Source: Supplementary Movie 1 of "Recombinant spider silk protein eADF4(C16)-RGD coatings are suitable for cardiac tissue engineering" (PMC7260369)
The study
The authors culture heart cells from 3-day-old rats on coatings of eADF4(C16)-RGD, an engineered spider silk protein carrying the RGD cell-adhesion motif, and compare them with cells on fibronectin or gelatin. They test attachment, viability, response to growth stimuli and beating.

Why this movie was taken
It is one of four example videos for the beating analysis (fibronectin or silk, each at 0.2% or 10% fetal bovine serum). This one should be the fibronectin control at 0.2% serum. Ventricular cells enriched for cardiomyocytes by pre-plating were seeded in chamber slides, left overnight, kept about 48 h in the stated serum, then given fresh medium overnight before filming. Single greyscale panel, apparently transmitted light; no fluorescent marker is described. Some non-muscle cells may remain. The paper describes 10-second recordings; this file has 144 frames, with no printed clock or scale bar.

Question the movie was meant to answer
Do the cells on this coating move or contract, and if so where, how often, how regularly and how fast?

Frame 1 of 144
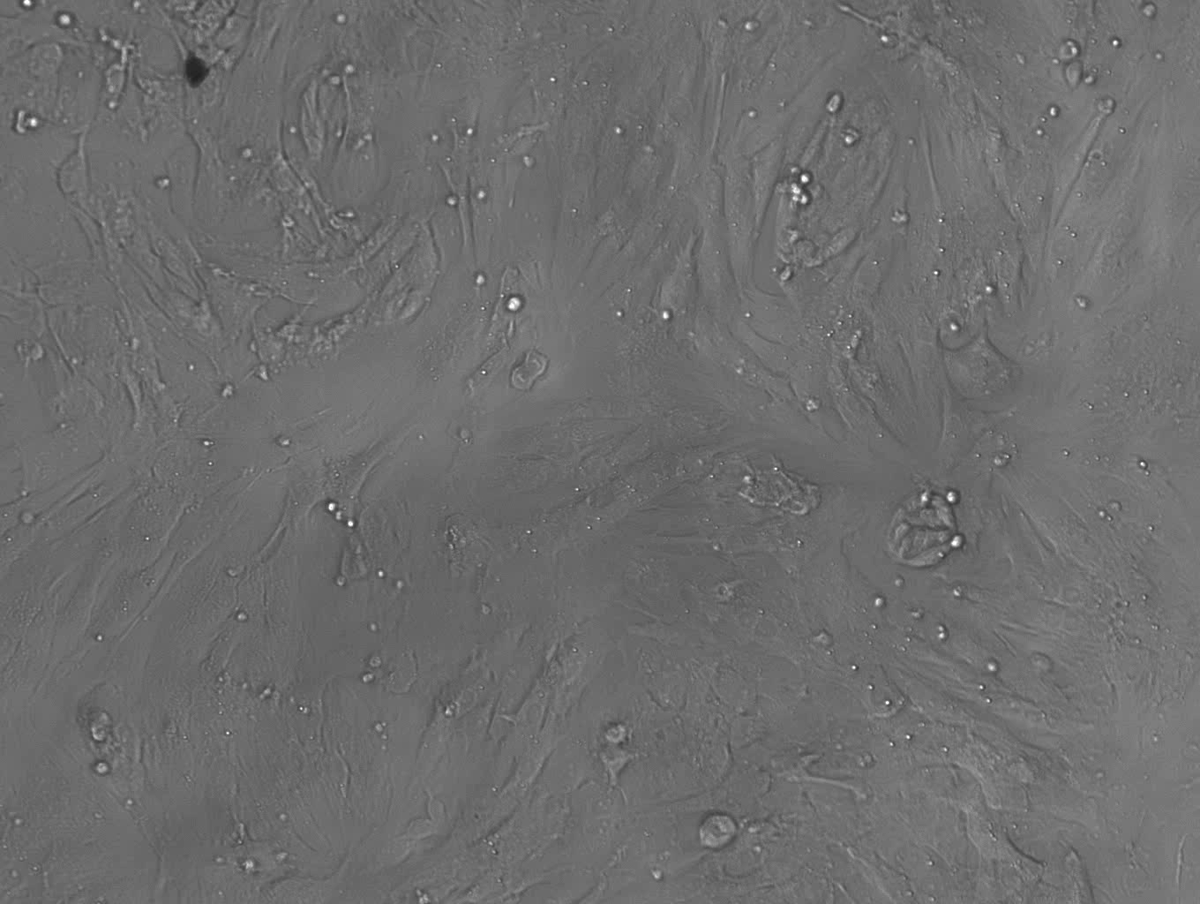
These neonatal rat ventricular cells have formed a nearly continuous, spread layer, so attachment to the presumed fibronectin coating has largely succeeded. Their thin margins merge with neighbours, and streaks of elongated cells or fibre bundles run in locally shared directions, some fanning out from common points, which suggests tension carried across the layer. Compact, wrinkled bodies sit among the flat cells, one with bright beads at its edge; these are probably poorly spread or dying cells, and the scattered small refractile spheres are probably blebs or debris. Without a marker, myocytes cannot be told from remaining fibroblasts.

In such cultures, some myocytes depolarise spontaneously. Calcium entering through L-type channels triggers further release from the sarcoplasmic reticulum, sarcomeres shorten, and calcium reuptake lets them relax. Integrins bound to fibronectin pass that force to the substrate, while gap junctions, where formed, spread excitation between cells. Fibroblasts do not twitch but can be tugged passively.

The movie tests whether that machinery is running after about two days in the chosen serum, and whether beats are local or shared, regular or erratic. The serum level itself is uncertain: the order of the four files fits the 10% fibronectin culture better than the 0.2% one. One still cannot separate contraction from rest, so this frame serves as a positional reference, not a known relaxed state.

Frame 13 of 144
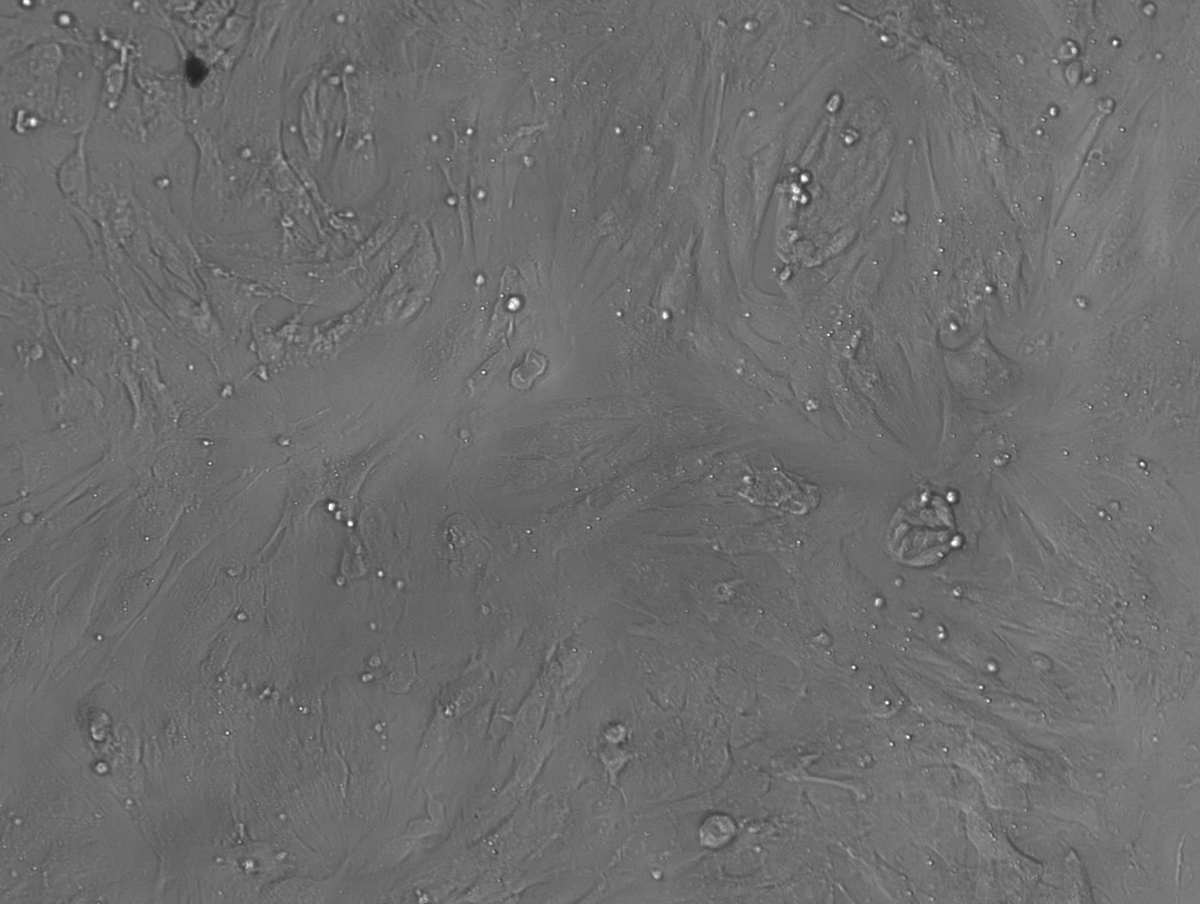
The layer beats once in this interval. Between frames 2 and 3 the myocytes shorten abruptly: spread cells below and to the right of the compact beaded cell are pulled away from it, the wrinkled central cell slides off the other way, and cells farther to the right move inward to meet the first group. Where neighbours draw together, cells are probably shortening actively; the layer around the beaded cell lies between such sites and is stretched. The pull peaks near frames 4 to 5, is half released by about frame 7 and almost gone by frame 13. The largest shifts are only about a twentieth of the beaded cell's width.

If the 144 frames span the described 10 seconds, shortening takes about 0.1 s and the twitch lasts about 0.35 s at half height, as expected when calcium release rapidly recruits cross-bridges and slower calcium removal lets them detach. Opposed movements that return rule out stage drift. Since the layer comes back close to where it was in frame 1, that frame showed rest. One beat gives no rate.

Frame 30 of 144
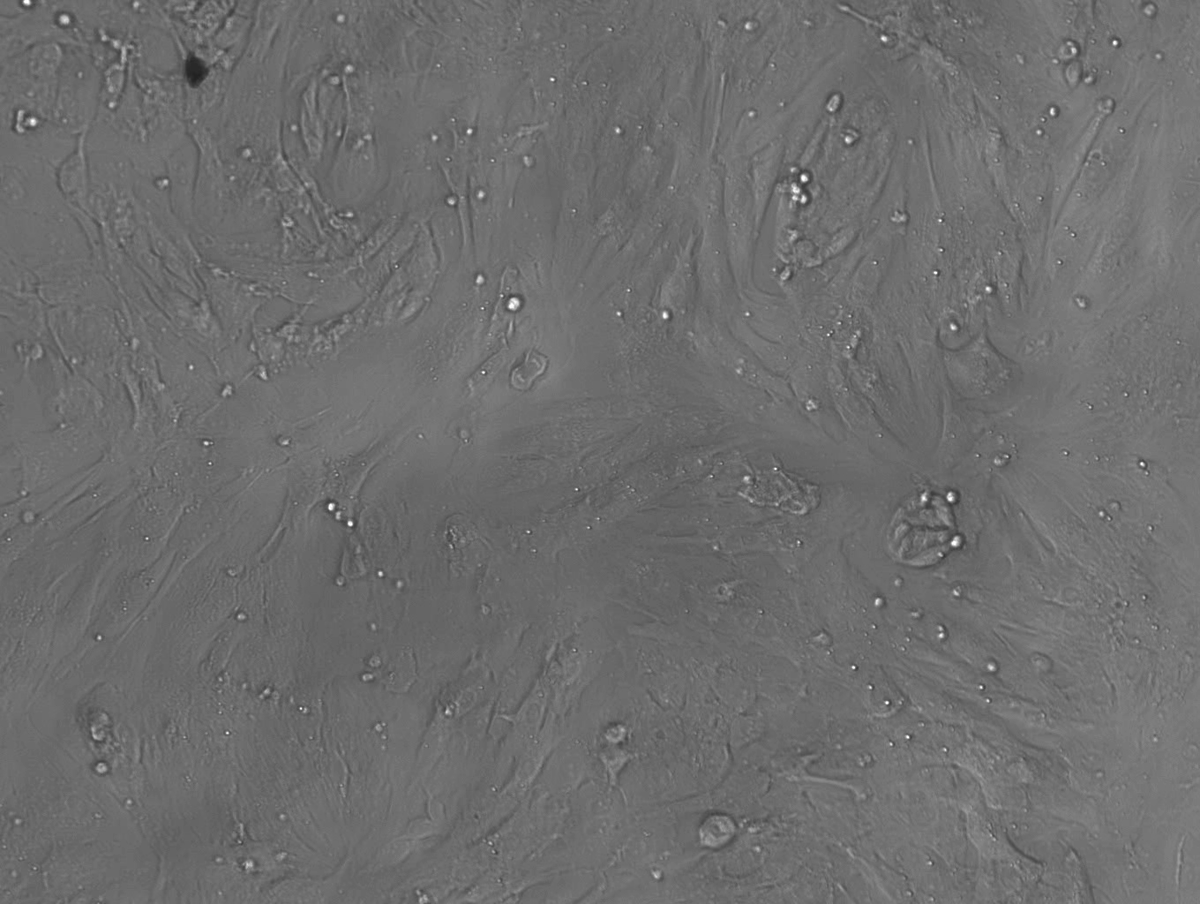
The myocytes are in diastole. From frame 13 to 30 the wrinkled central cell, the compact beaded cell and the spread cells around them hold their positions, apart from the last few per cent of recoil from the first twitch, which fades by about frame 25. Such a slow tail fits a viscoelastic sheet: most force goes as cross-bridges detach, and strained adhesions and stretched neighbours then creep back.

If the recording lasts 10 seconds, about 1.9 seconds have passed since the onset near frame 3 without a repeat. Published neonatal rat cultures can beat at about 129 per minute (PMC3440323), so this one is either slow or irregular. Cytosolic calcium is probably low while the pacing cells drift toward threshold, carried by inward pacemaker, calcium and sodium-calcium exchange currents. The movie reports only force on the layer, so it cannot show which of these sets the pace. A second beat is needed before any rate can be given.

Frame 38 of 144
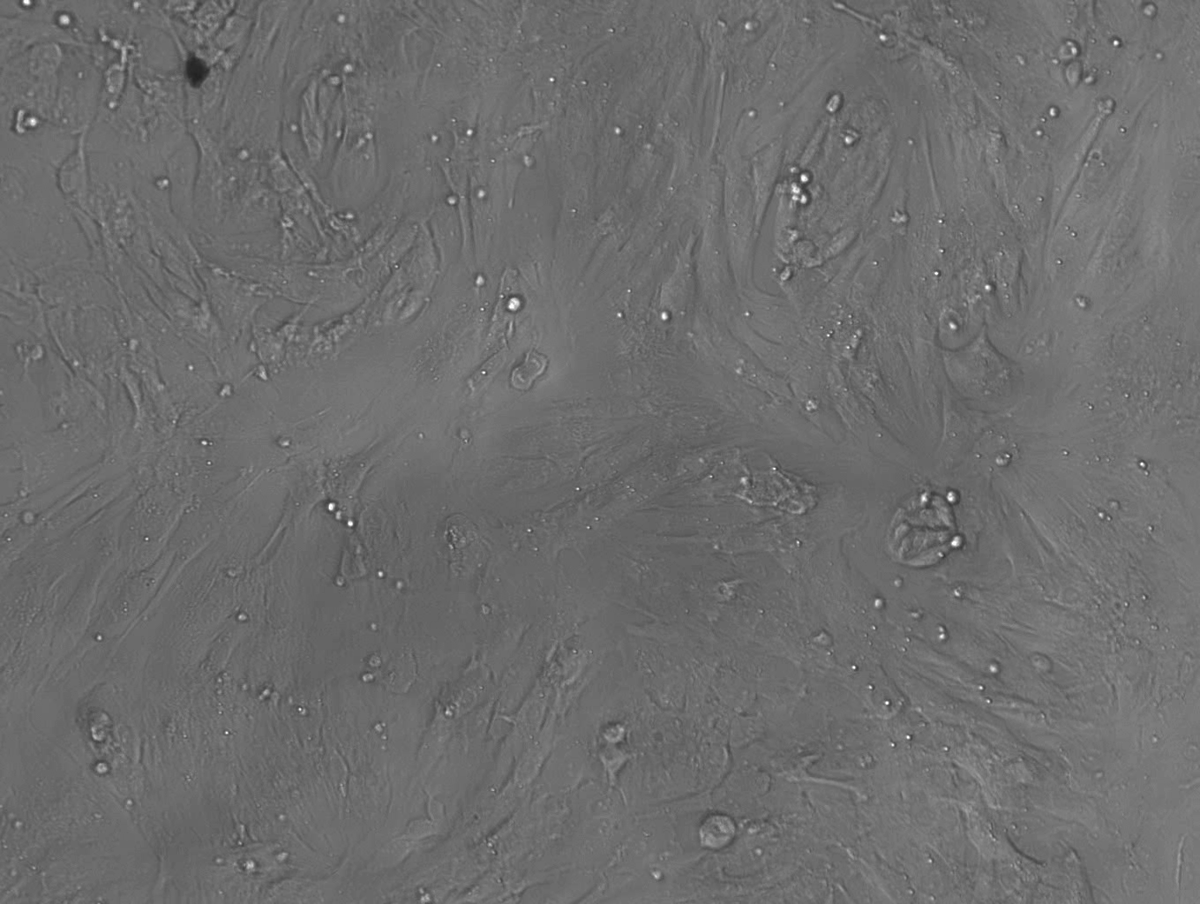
The myocytes beat a second time. Still at rest at frame 32, they shorten almost completely between frames 33 and 34, peak near frame 36, and by frame 38 have given back roughly two fifths of the movement. The wrinkled central cell again slides away from the compact beaded cell, spread cells below and to the right of the beaded cell are pulled off the other way, cells at the far right move in to meet them, and other groups shift at the upper left. The beaded cell hardly moves. The pattern is the same as in the first twitch, so the same cells are generating force and the same cells are being dragged.

The interval is about 31 frames, near 2.2 s or 28 beats per minute if the file spans 10 s. Opposed movements exclude stage drift, and the abrupt rise fits calcium release switching on many cross-bridges together. Movement in widely separated parts of the layer within about one frame points to shared excitation. If pacing is regular, the next beat is due near frame 65.

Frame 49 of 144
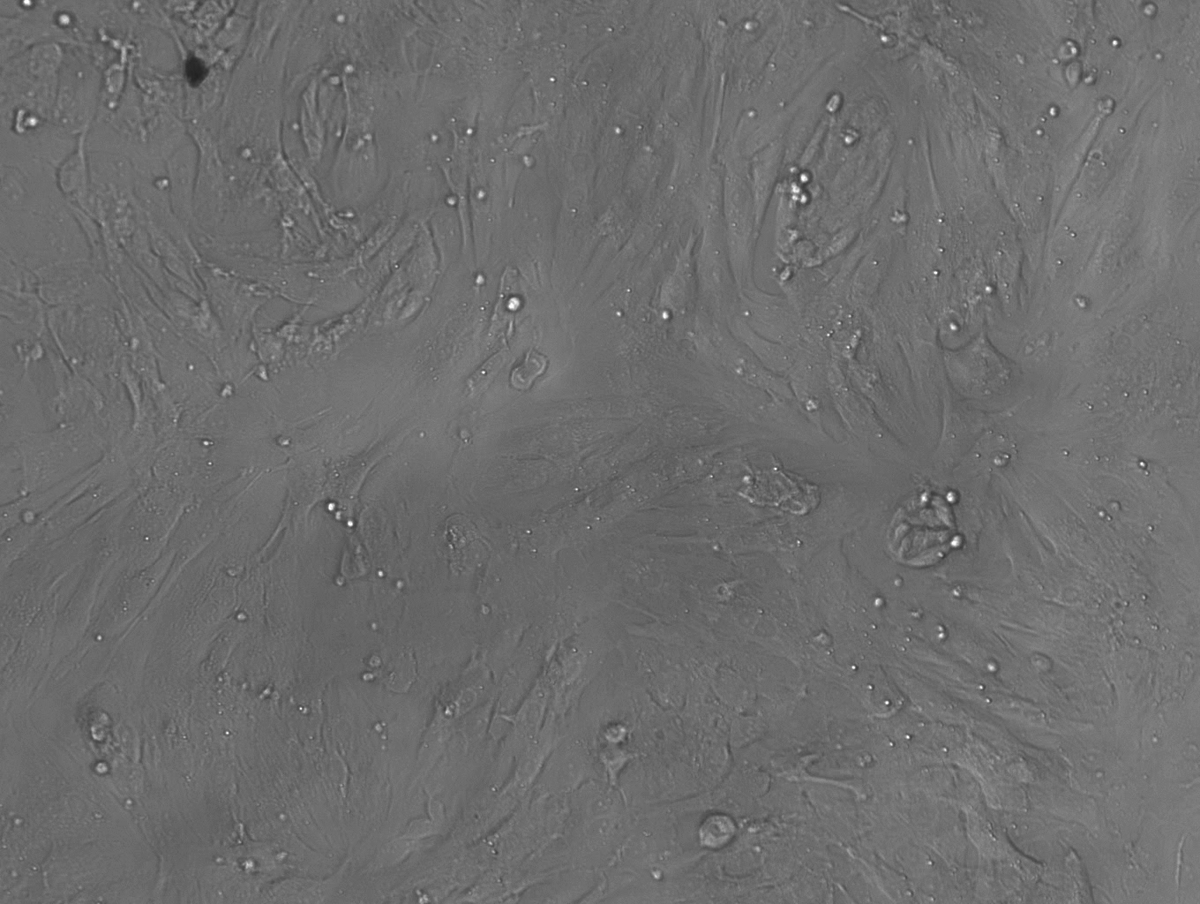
The myocytes relax, completing the second twitch. From frame 38 the wrinkled central cell slides back toward the compact beaded cell, and the spread cells on the far side of the beaded cell return from the opposite direction. Half of the pull is gone just after frame 38, nine tenths by frame 42, and the small remainder fades by about frame 49.

If the recording spans 10 s, the twitch lasts about 0.33 s at half height, and relaxation, even at its fastest, runs at roughly half the speed of shortening. That asymmetry is expected: calcium release is abrupt, while SERCA and sodium-calcium exchange clear it gradually and strained adhesions and neighbouring cells recoil with a lag. The layer comes back to the same position as before, so the twitch leaves no lasting strain and the adhesions appear to hold. The beaded cell barely moves, either because it is not shortening or because the pulls around it cancel.

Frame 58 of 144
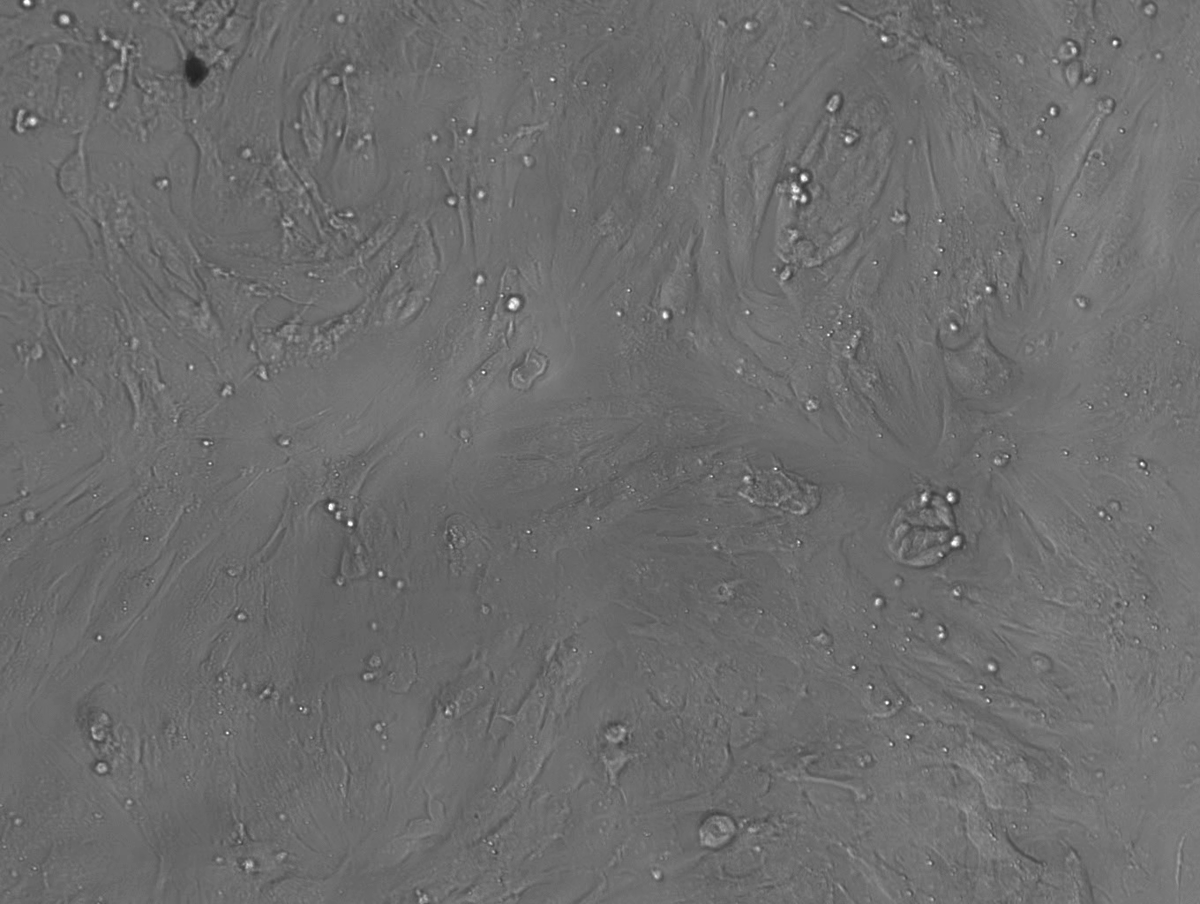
The myocytes are in diastole again. From frame 49 to 58 the wrinkled central cell, the compact beaded cell and the small bodies on the surrounding spread cells hold their positions, with no shift larger than frame-to-frame flicker. The sheet therefore rests at one stable length between beats, with neither a slow contracture nor creep.

If the file spans 10 s, about 1.7 s have passed since the onset near frame 34. That is well beyond the refractory period of typical neonatal myocytes, so recovery of excitability is unlikely to be what delays the next beat. More probably, slow diastolic depolarisation, driven by pacemaker current and calcium-linked sodium-calcium exchange, has not yet reached threshold. No extra beat interrupts the pause, and every part of the layer stays quiet, so no independent group of cells is beating in between. With only one interval measured so far, regularity is still open; a beat near frame 65 would support it.

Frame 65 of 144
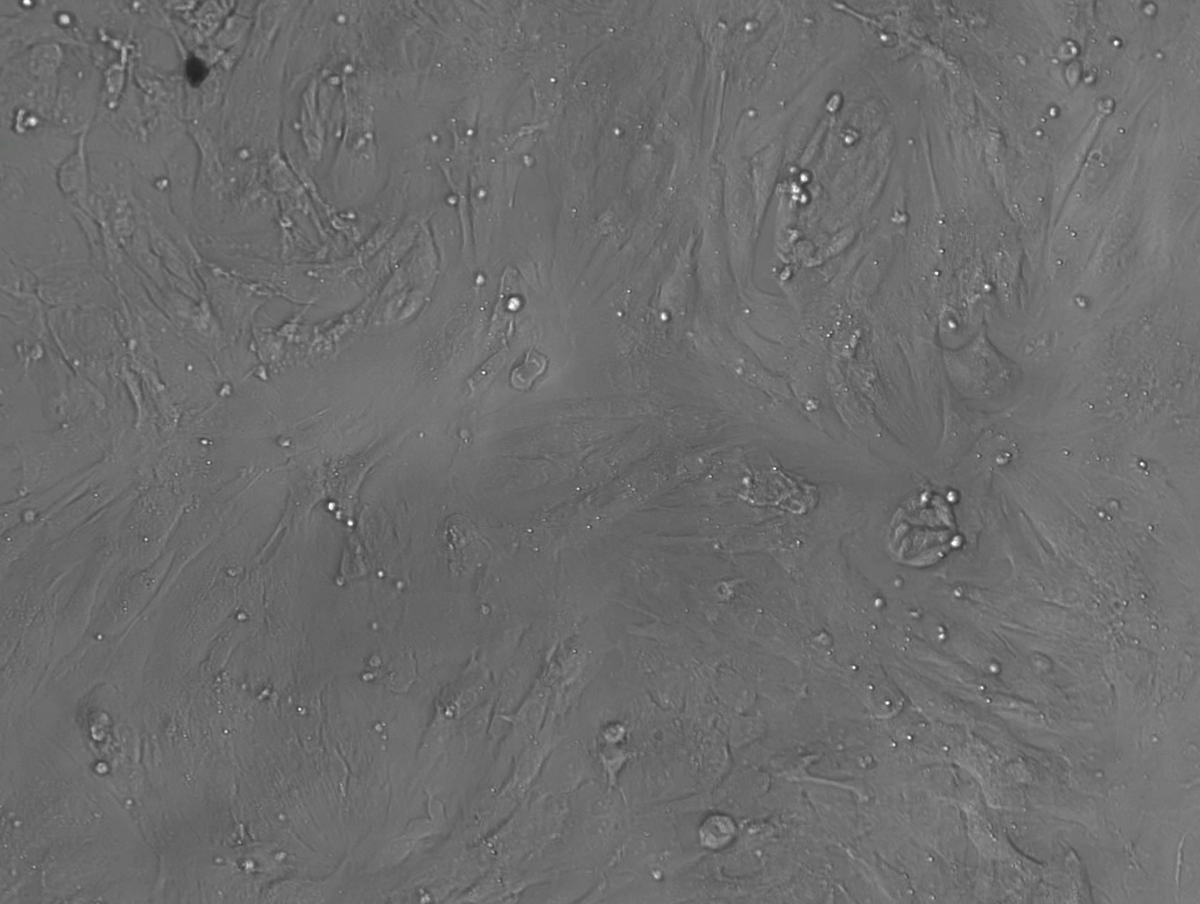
The myocytes start a third twitch, on schedule. The layer is quiet through frame 64; at frame 65 it has already made about seven tenths of its full movement. Spread cells below and to the right of the compact beaded cell are pulled away from it, the wrinkled central cell moves off the other way, and groups at the upper left shift too, while the beaded cell hardly moves. The pattern repeats that of the first two twitches, so the same cells are shortening and dragging the same neighbours.

The two intervals are both about 31 frames, near 2.2 s if the file spans 10 s, or 28 beats per minute. Equal intervals favour one stable source, in which diastolic depolarisation reaches threshold after the same delay each time, over sporadic excitation. Widely separated parts of the layer start together within the 70 ms frame spacing, which suggests that excitation spreads through gap junctions, although mechanical pull alone could also arrive that fast nearby.

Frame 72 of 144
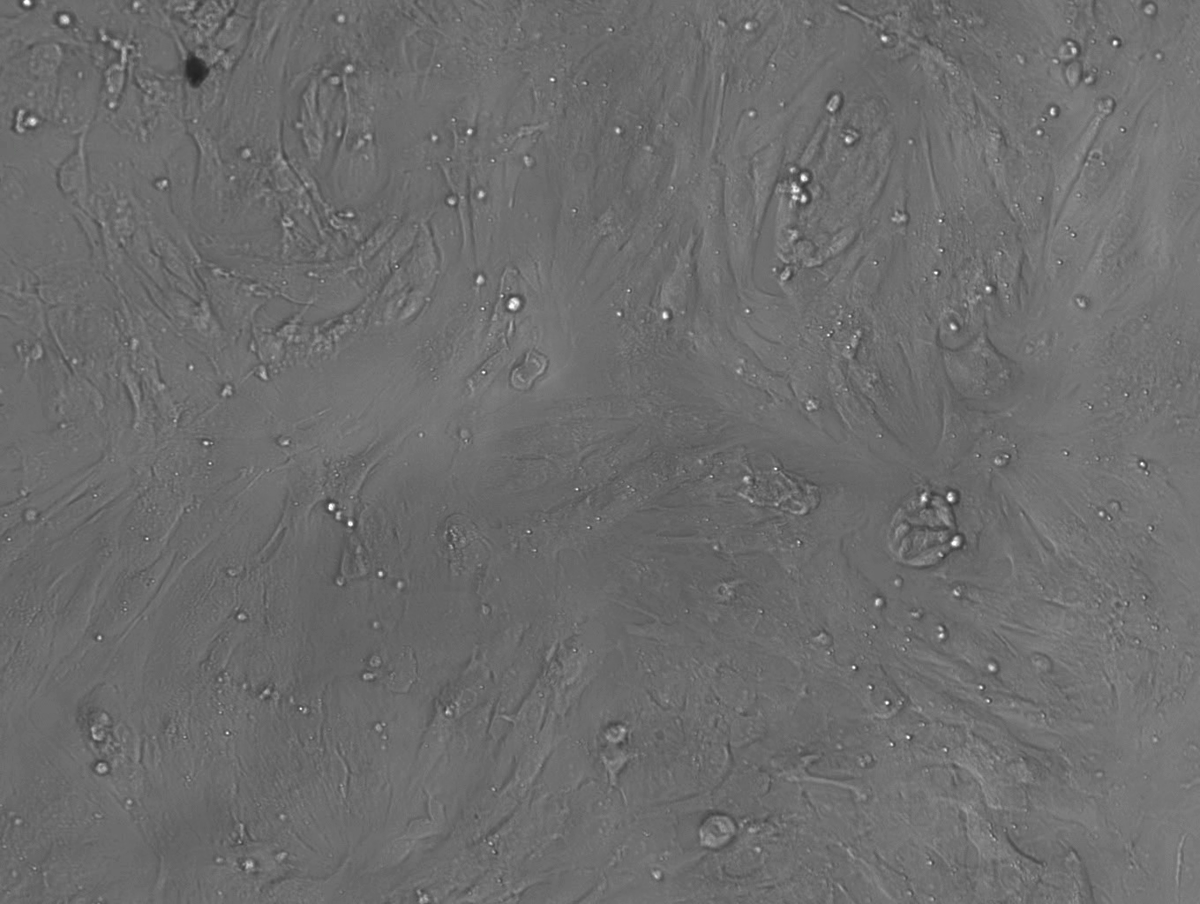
The myocytes finish shortening and relax. Tension keeps building to a peak near frame 67, holds through frame 68, then falls quickly: half is gone by about frame 69 and nine tenths by frame 72. During the fall the wrinkled central cell slides back toward the compact beaded cell, the spread cells beyond it return from the opposite side, and the upper-left groups move back to their resting places.

This inward movement is relaxation, because it ends at the position the layer holds during its long quiet periods. Calcium reuptake and extrusion let cross-bridges detach, and the stretched region around the beaded cell, together with strained adhesions, pulls the sheet home. If the file spans 10 s, the third twitch lasts about 0.33 s at half height, the same as the second, and reaches the same size. Constant size and duration suggest that a similar amount of calcium is released and cleared at each beat, though calcium itself was not recorded.

